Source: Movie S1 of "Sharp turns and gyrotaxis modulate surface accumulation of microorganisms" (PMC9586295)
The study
The authors track the marine alga Heterosigma akashiwo swimming in a small PDMS channel near vertical and horizontal rigid walls, measure swimming speed, turning and cell distribution, and compare the data with models. The alga has two flagella: a forward one that normally pulls the cell along, and a trailing one used to influence its orientation.

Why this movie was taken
Most of the tracking was at low magnification, where flagella are not resolved. For a small number of cells the authors used a high-resolution microscope to see body and flagella near a wall; this is one such cell. Bright-field, no fluorescent marker, 60x, 200 frames per second (5 ms per frame), viewed in the horizontal plane. Single panel: the wall is along the bottom edge (labelled "Wall"); the dark oval is the cell body (about 10 µm) and the thin lines from it are flagella. Scale bar 10 µm; printed clock 0.000 to 1.065 s; playback 32 times slower than real time. The small icons at top right are not part of the specimen.

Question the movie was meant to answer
How do the cell body and each of the two flagella behave when a cell swims in the region near a wall?

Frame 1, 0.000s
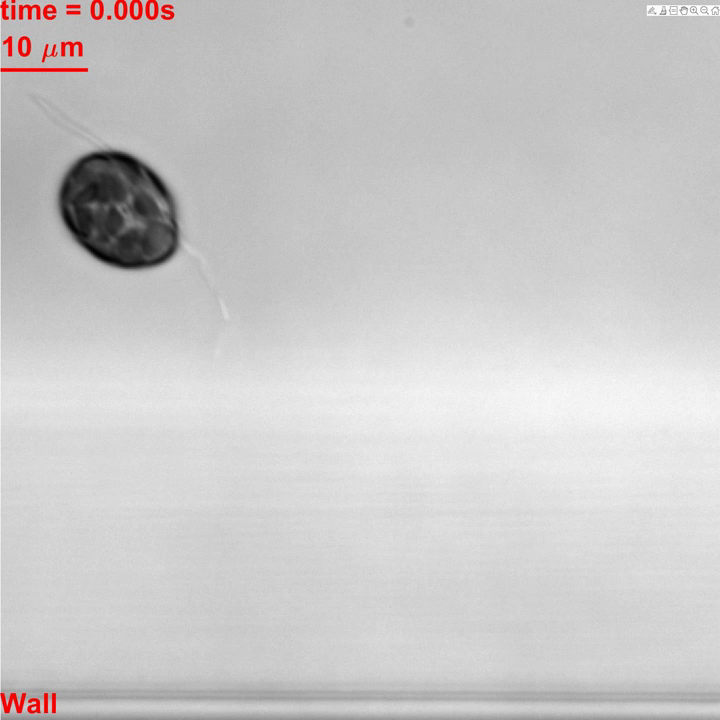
The system is a single Heterosigma akashiwo cell, a raphidophyte with no rigid cell wall, swimming where viscosity dominates and inertia is negligible, so it moves only while its flagella work. Dynein motors bend both flagella. In related heterokont algae, stiff hairs on the forward flagellum reverse the thrust of its base-to-tip waves, so it pulls the body along; the smooth trailing flagellum helps set orientation. The experiment asks whether a nearby wall changes this division of labour, through flow, flagellar contact or a behavioural response.

At the start the cell is free of the wall, its body about 50 µm away, several body lengths, so contact cannot yet be acting and hydrodynamic influence should be weak. The oval body is tilted, one end aimed obliquely at the wall. A curved flagellum reaches about 15 µm from that end, fading at its tip, perhaps by leaving the focal plane; it is probably the forward, pulling one. The second extends about 10 µm beyond the opposite end, nearly straight and in line with the body, as expected of a trailing flagellum. The dark compartments in the body are probably chloroplasts. One frame cannot show beating or travel, so the heading toward the wall is inferred from this posture.

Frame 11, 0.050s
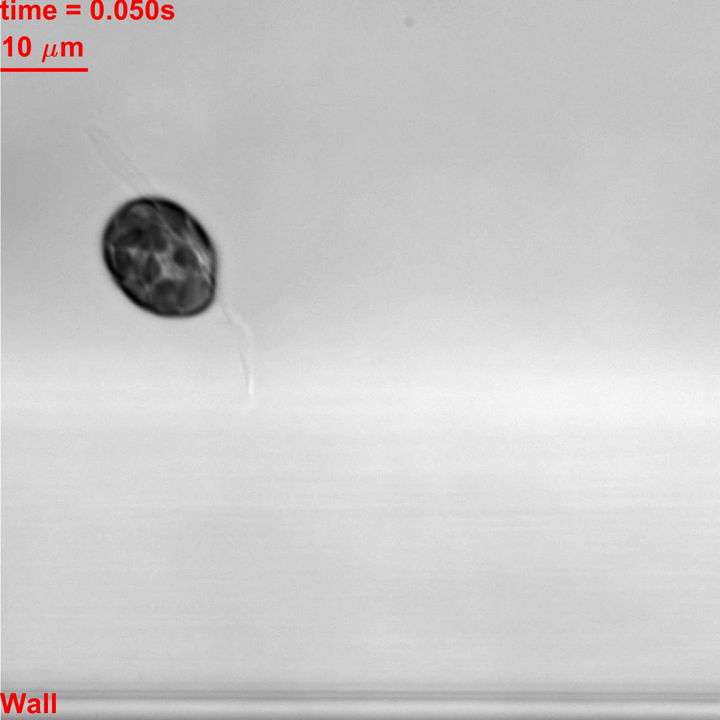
The cell is swimming flagellum-first toward the wall, which confirms the heading inferred earlier and identifies the leading flagellum as the puller. Its body advances about 7 µm obliquely in 50 ms, roughly 140 µm/s, with no visible stop. Bends in the leading flagellum shift from near the body toward the tip, and similar shapes recur 20–25 ms apart, about 45 beats per second, though 5 ms sampling could hide a faster rhythm. Outward-travelling waves that pull rather than push fit thrust reversal by stiff hairs, which are not resolved here.

The trailing flagellum stays nearly straight, without an obvious travelling wave, so it probably adds little thrust. The body turns by about 7°, steepening the heading toward the wall. The leading flagellum's tip is still over 30 µm from the wall, so contact cannot cause this; a steady torque from off-centre beating or a normal swimming wobble is likelier. The chloroplast-like pattern is largely preserved, indicating little roll.

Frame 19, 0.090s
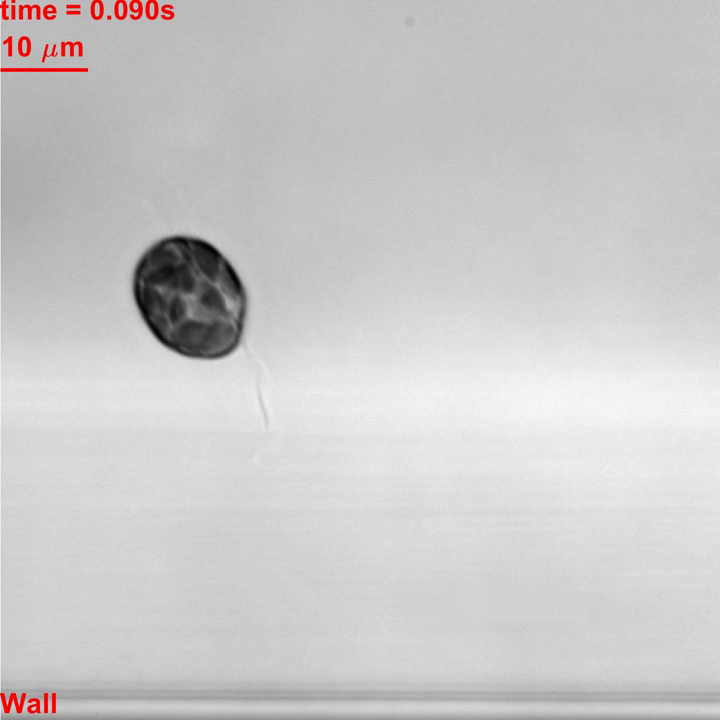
The leading flagellum keeps pulling the cell toward the wall at an almost unchanged pace: the body advances about 5.6 µm in 40 ms, roughly 140 µm/s. Its outward-travelling bends again recur 20–25 ms apart, about 45 beats per second, so each beat carries the cell a little over 3 µm, with the same sampling caveat. The body axis turns another 6° or so in the same direction as before, steepening the approach.

The trailing flagellum changes more in appearance. It first projects rearward as two close, nearly parallel lines that meet at the tip, probably one filament seen slightly out of focus. It then swings, and only its tip stays sharp while the lines spread apart toward the body, before it largely fades out of the focal plane. A line along the body suggests that it arises near the front and runs backward, as in other raphidophytes. Speed barely responds, so thrust does not depend strongly on its posture here; steering may follow later. The leading tip remains about 25 µm from the wall, ruling out contact as the trigger.

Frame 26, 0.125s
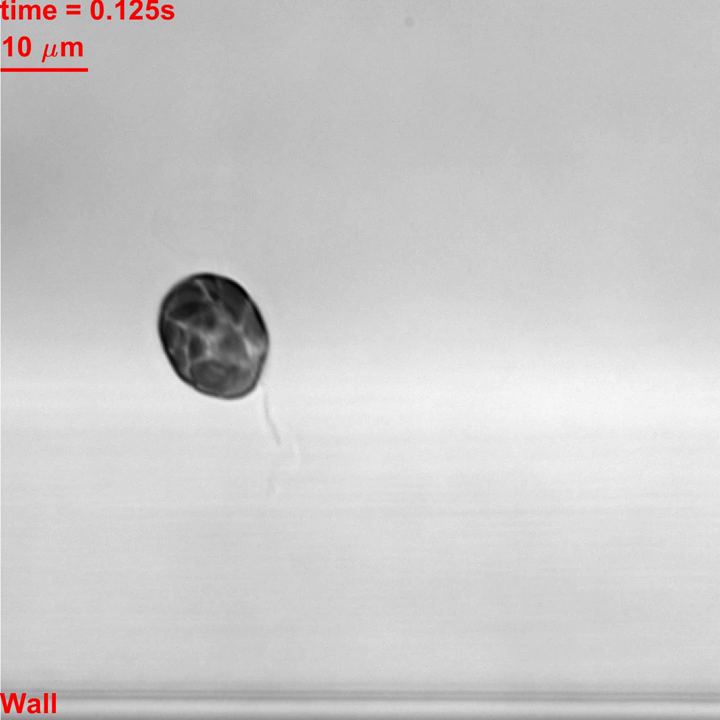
The cell holds its cruise toward the wall, driven by the leading flagellum. Its body advances about 5 µm in 35 ms, roughly 145 µm/s. A bend near the flagellar base moves outward over successive frames, and matching shapes reappear 20–25 ms later, again about 45 beats per second. With no inertia to carry it, the cell can only keep this pace if pulling continues beat after beat.

The body axis turns another 7° in the same direction, about 20° since the start, and the path curves with it toward the wall-normal. The leading flagellum joins the front end off the midline, on the side that would turn the nose this way when it pulls, so an off-axis pull is a plausible cause of this sustained turn. The chloroplast pattern shifts only slightly, so there is little roll. The trailing flagellum stays mostly out of focus, seen only as faint arcs behind the body, so its steering contribution cannot be judged. The leading tip is still over 20 µm from the wall, so flagellar contact is not the cause.

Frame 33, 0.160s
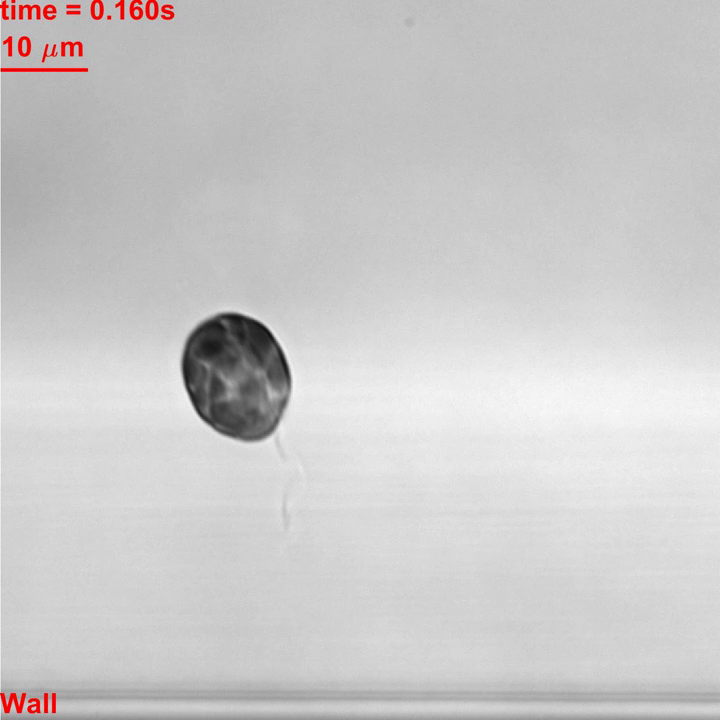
The leading flagellum is still the engine, pulling the cell obliquely toward the wall without slowing. The body advances about 5.3 µm in 35 ms, roughly 150 µm/s, slightly faster than at the start. The flagellum's shapes recur 20–25 ms apart, again fitting about 45 beats per second.

The body axis turns another 6° in the same direction, so this is a sustained curve rather than a back-and-forth wobble: the axis is now about 22° from the wall-normal, having begun near 48°. The turn has gone on at a similar rate, roughly 150° per second, while the wall came 20 µm nearer, which suggests a torque built into the swimming stroke rather than one imposed by the wall. The chloroplast-like compartments shift and lose some definition at the front, suggesting a slight roll or a small change in depth. The trailing flagellum is not resolved, so its role stays open.

The leading tip is now just under 20 µm from the wall. A free swimmer exerts no net force on the water, so its wall interaction should fall off quickly with distance.

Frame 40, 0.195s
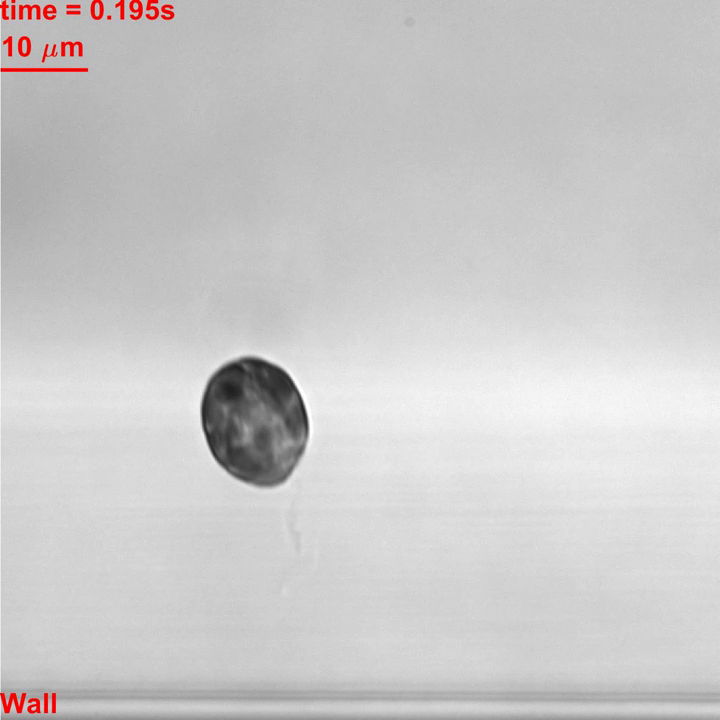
The leading flagellum keeps pulling the cell, and the wall's approach has not yet visibly altered its stroke. The body advances about 5.5 µm in 35 ms, near 157 µm/s, continuing a slight rise in speed. The flagellum's shapes at 0.165 and 0.170 s return at about 0.185 and 0.190 s, close to the usual rhythm of about 45 beats per second. Its visible tip is now about 11 µm from the wall and the front of the body about 23 µm, so neither can be responding to contact.

The body axis turns another 6° in the same direction as before, to about 16° from the wall-normal, at no greater rate than far from the wall. The chloroplast-like pattern gradually loses contrast and the leading flagellum becomes fainter and patchier, so the cell is probably rolling slightly or shifting in depth; weaker beating is unlikely because speed holds. The haze behind the body is rounded and as wide as the body, so it is more likely an optical ghost than the trailing flagellum, whose posture remains unseen.

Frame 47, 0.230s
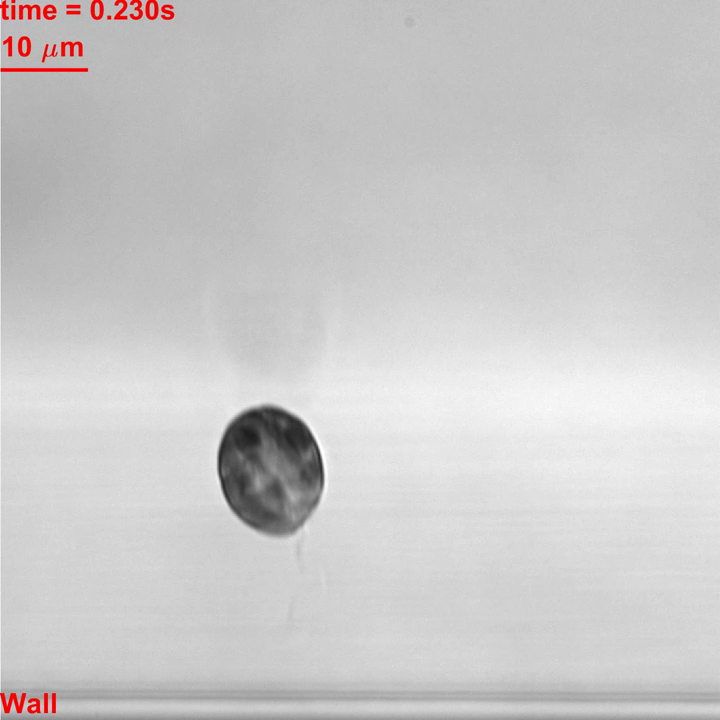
The leading flagellum still pulls the cell toward the wall without braking, even though the body front is now only about 18 µm away, under two body lengths. The body advances about 6 µm in 35 ms, roughly 165 µm/s, slightly faster than before, and its axis turns only some 4° further. The visible flagellar tip is about 8 µm from the wall, so there is still no contact, and nothing suggests the cell senses the wall at this range.

The flagellum keeps changing shape but appears in broken segments, probably because its bends leave the focal plane. Its rhythm stays close to 45 beats per second, so the higher speed comes with a longer advance per beat, about 3.7 µm, rather than faster beating. A paler diagonal band gradually emerges between the chloroplast-like compartments while the body outline stays sharp, favouring a slow roll over a large depth change.

The trailing flagellum is hidden or out of focus, so its role remains unseen here.

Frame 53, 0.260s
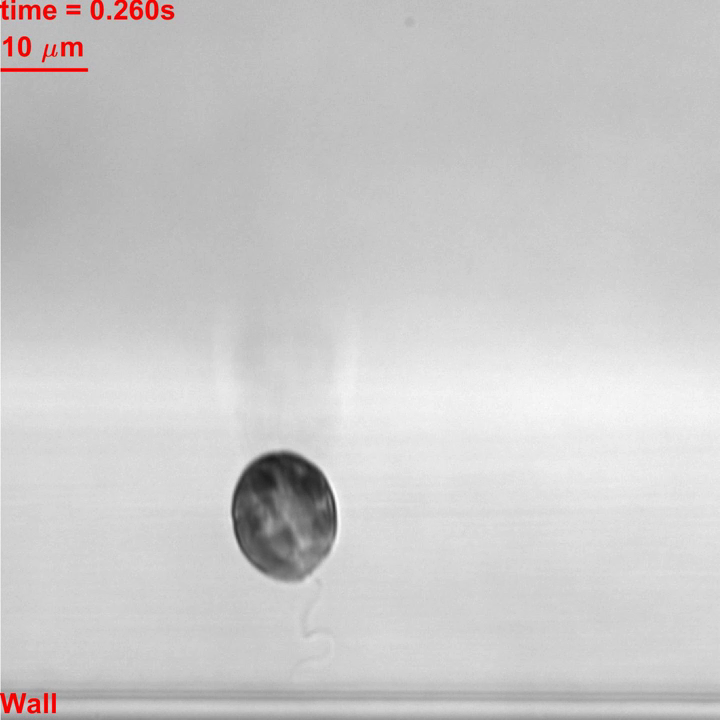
The leading flagellum has now brought its own tip almost to the wall, yet the cell shows no avoidance. The body advances about 5.3 µm in 30 ms, roughly 178 µm/s, in even steps, so its front is about 13 µm from the wall and the visible flagellar tip only 1–2 µm. The speed has climbed steadily from about 140 µm/s while the beat stays near 45 per second, so each beat now carries the cell about 4 µm. That rise began far from the wall, so a stronger or better-directed stroke is likelier than wall attraction, though a puller facing a wall can be drawn toward it in theory. The axis turns another 5° in the same direction, to within 10° of the wall-normal.

The flagellum was faint and broken for most of this interval, then appears at 0.260 s as one deep S with a hooked end. The beat plane probably rotated into focus as the body slowly rolls. Near-wall drag or brief contact could also bend the tip; its end merges with the blurred edge of the wall, so contact is neither resolved nor excluded.

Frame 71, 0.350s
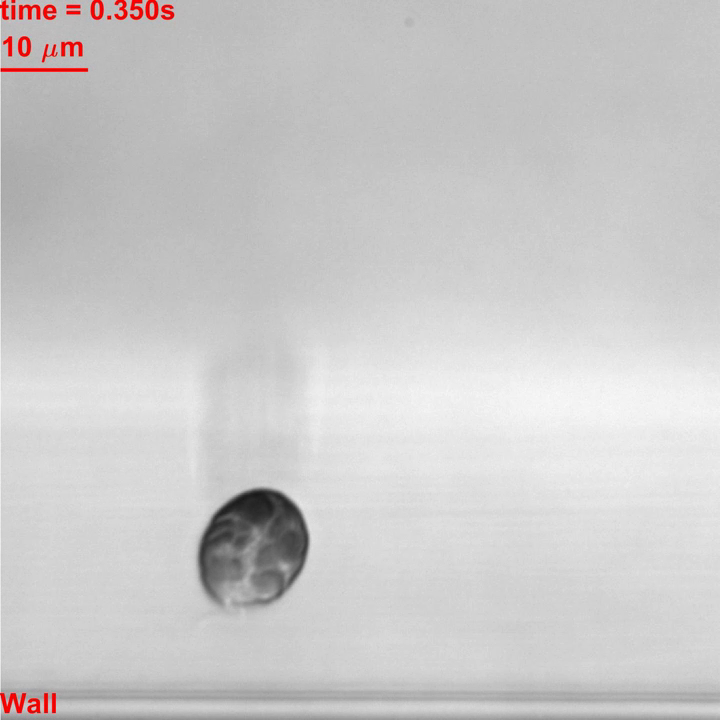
The cell abruptly ends its forward run, and the slow turn it was already making becomes a fast one, just as its leading flagellum comes within 1–2 µm of the wall. It advances nearly 2 µm by 0.275 s and is slowest, near 35 µm/s, at about 0.280 s, its body front still 10–11 µm from the wall. It then moves sideways at 50–80 µm/s while its front swings nearly 40°, from almost facing the wall to oblique on the other side.

The flagellum folds like a concertina between 0.260 and 0.275 s: its visible reach ahead of the body halves, from about 11 to 5–6 µm, leaving about 5 µm of clear water before the wall. Squeezing between an advancing body and the wall would have kept the tip pressed there, so a triggered change in beating fits better than simple buckling, although part of the flagellum may be out of focus. From 0.295 s the folded flagellum opens out sideways across the front, toward the side the cell turns to, and keeps changing shape, with a bend near its base returning about every 25 ms. It is therefore probably still beating and pulling the nose round.

Body collision is ruled out. Flagellar contact or close-range interaction is the likely trigger; a calcium-dependent response, known in other algae, is only a guess.

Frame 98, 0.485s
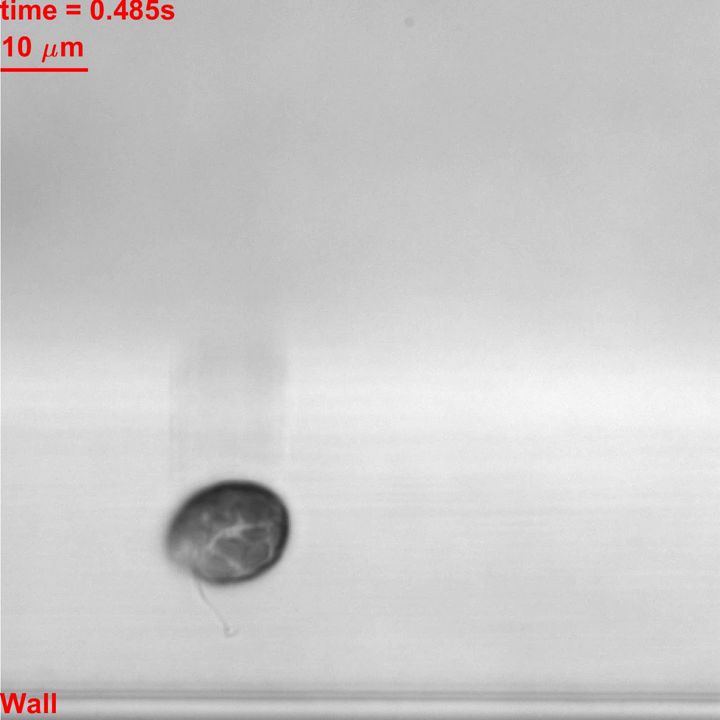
The reorientation becomes a retreat without the body ever touching the wall. The halt was only a pause: by 0.395 s the cell creeps obliquely wallward again at roughly 85 µm/s, bringing its body to about 7 µm from the wall, the leading flagellum still glimpsed lying toward the turn side. Within about 10 ms it reverses, backing off at up to about 80 µm/s and nearly 5 µm in all by 0.485 s. The turn slips back about 5° as the reversal starts, then resumes; overall the axis swings about 45°, most of the way to parallel with the wall. The chloroplast-like pattern rearranges too, so roll or out-of-plane turning contributes.

Retreat with the front still angled wallward cannot come from ordinary forward pulling; the leading flagellum, now out of focus, is probably redirected, or its thrust altered. From 0.430 s a second filament comes into focus, springing from the flank just behind the front toward the wall and ending in a small hook still over 6 µm short of it. Its shape barely changes from one 5 ms frame to the next, so it is not beating at the leading rate and is probably the trailing flagellum, held out sideways. In Phytophthora zoospores, related heterokonts, the rear flagellum stops during turns while the front one changes its stroke (PMC9068220).

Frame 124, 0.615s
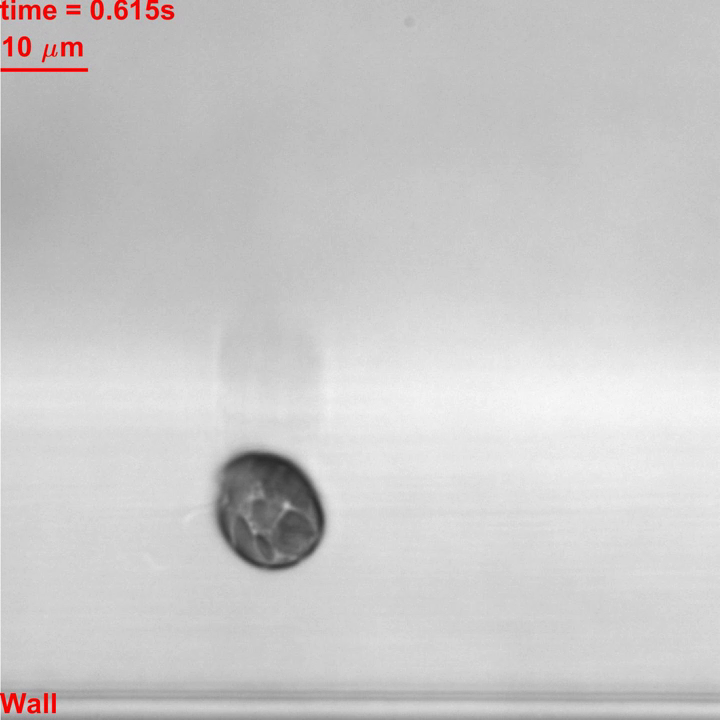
The cell now turns its front away from the wall, completing an escape-like reorientation with no sign of wall contact. It first backs off about 2.5 µm by 0.530 s, near 60 µm/s, and its axis passes through parallel with the wall. Retreat then ends: the cell shifts about 5 µm along the wall at a similar speed, staying near 14 µm away. Its axis swings about 75° in all, so the presumed front points obliquely outward. The drift is mostly tail-first, so normal pulling has not resumed.

The filament on the flank, probably the trailing flagellum, stays attached at the same place and swings round with the body, splayed at roughly right angles to it. Its hooked tip moves from about 6 to about 10 µm from the wall by 0.550 s, and its middle then fades out of focus. It bends slowly but shows no regular beat, so it looks more like a held-out fin than an engine, and probably shapes the turn by its drag. Turning continues with the tip this far out, so ongoing contact cannot be driving it. Without inertia, something must still generate torque, most likely the leading flagellum, which is not in view. Newly distinct chloroplast-like compartments suggest simultaneous rolling.

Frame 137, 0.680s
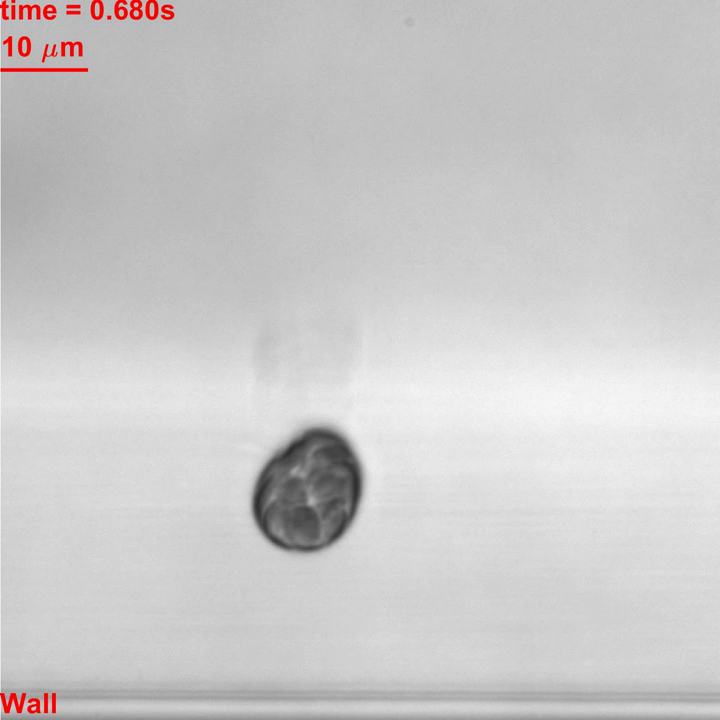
The cell passes from turning on the spot to leaving the wall, with its presumed front increasingly leading the motion. Its axis swings another 50° or so in the same sense, fastest early on at about 1,000° per second, through perpendicular to the wall, and now leans toward the side it is drifting to. The body moves about 5 µm at a fairly even 75–80 µm/s, first mostly along the wall, then more outward, widening the gap from about 14 to 16 µm. Path and body axis now roughly agree, so forward pulling is returning, though at about half the approach speed.

From about 0.640 s a faint, changing strand appears ahead of the front, leaning some 10–45° toward the side the cell is turning to. It is probably the leading flagellum, and a pull angled that way would drive the turn. The splayed filament remains visible at its base throughout, rising from a shallow indentation on the opposite flank; with the leading flagellum ahead, it can now be taken as the trailing one. The indentation may be the groove from which raphidophyte flagella emerge, rolled into view. Continued turning this far out again argues for active flagellar torque over contact.

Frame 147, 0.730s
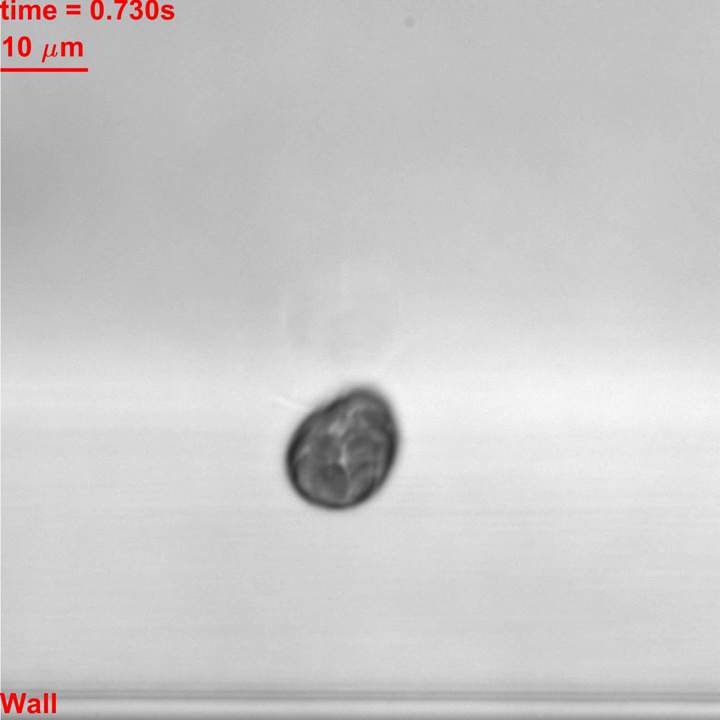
The cell now drives away from the wall with normal front-first swimming largely restored. Its body advances about 6 µm in 50 ms, roughly 120 µm/s, against 75–80 µm/s in the previous interval and 140–180 µm/s on approach, and its gap from the wall widens from about 16 to 21 µm. The axis turns only about 10° further, so reorientation has nearly ended and flagellar work now goes mainly into travel.

The strand ahead of the front, the leading flagellum, becomes clearer and now points more nearly along the path instead of leaning to the turn side, which fits the fall in turning rate; no beat can be followed reliably. The trailing flagellum, still rising from the indented flank, projects sideways, so turning has nearly stopped without its swinging back to a trailing position. The chloroplast-like pattern and indentation persist, so rolling has slowed; the stable indentation favours a groove over passing deformation. Recovery this far from the wall suggests restored flagellar thrust rather than a push from the wall.

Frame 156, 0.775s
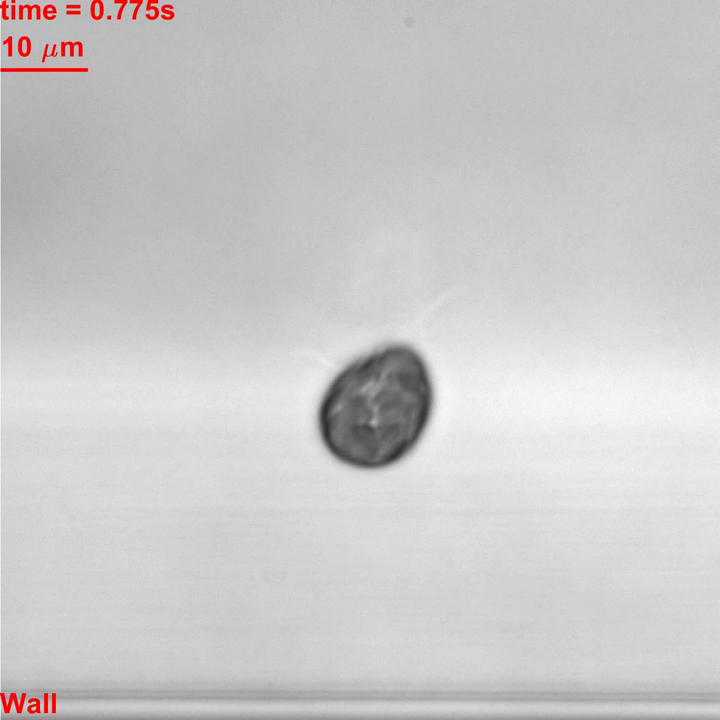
The cell has regained nearly its approach-speed cruise, now directed away from the wall and again pulled by its leading flagellum. The body advances about 6 µm in 45 ms, roughly 135 µm/s, along an oblique path, and its gap from the wall widens from about 21 to 25 µm.

The strand ahead of the front sharpens into a curved filament with about 8 µm visible, and its bend changes between successive frames and moves outward. That confirms it as the beating leading flagellum. Similar long arcs at 0.740 and 0.760 s fit the beat of about 45 per second seen on approach.

The trailing flagellum stays splayed sideways from the indented flank with only modest changes in angle and curvature, much as it was held during the turn. The body axis and chloroplast-like pattern barely change, so the cell neither turns nor rolls much. This sideways posture therefore does not by itself produce strong turning; it may be holding orientation, or its torque may be balanced by the leading flagellum's off-axis pull.

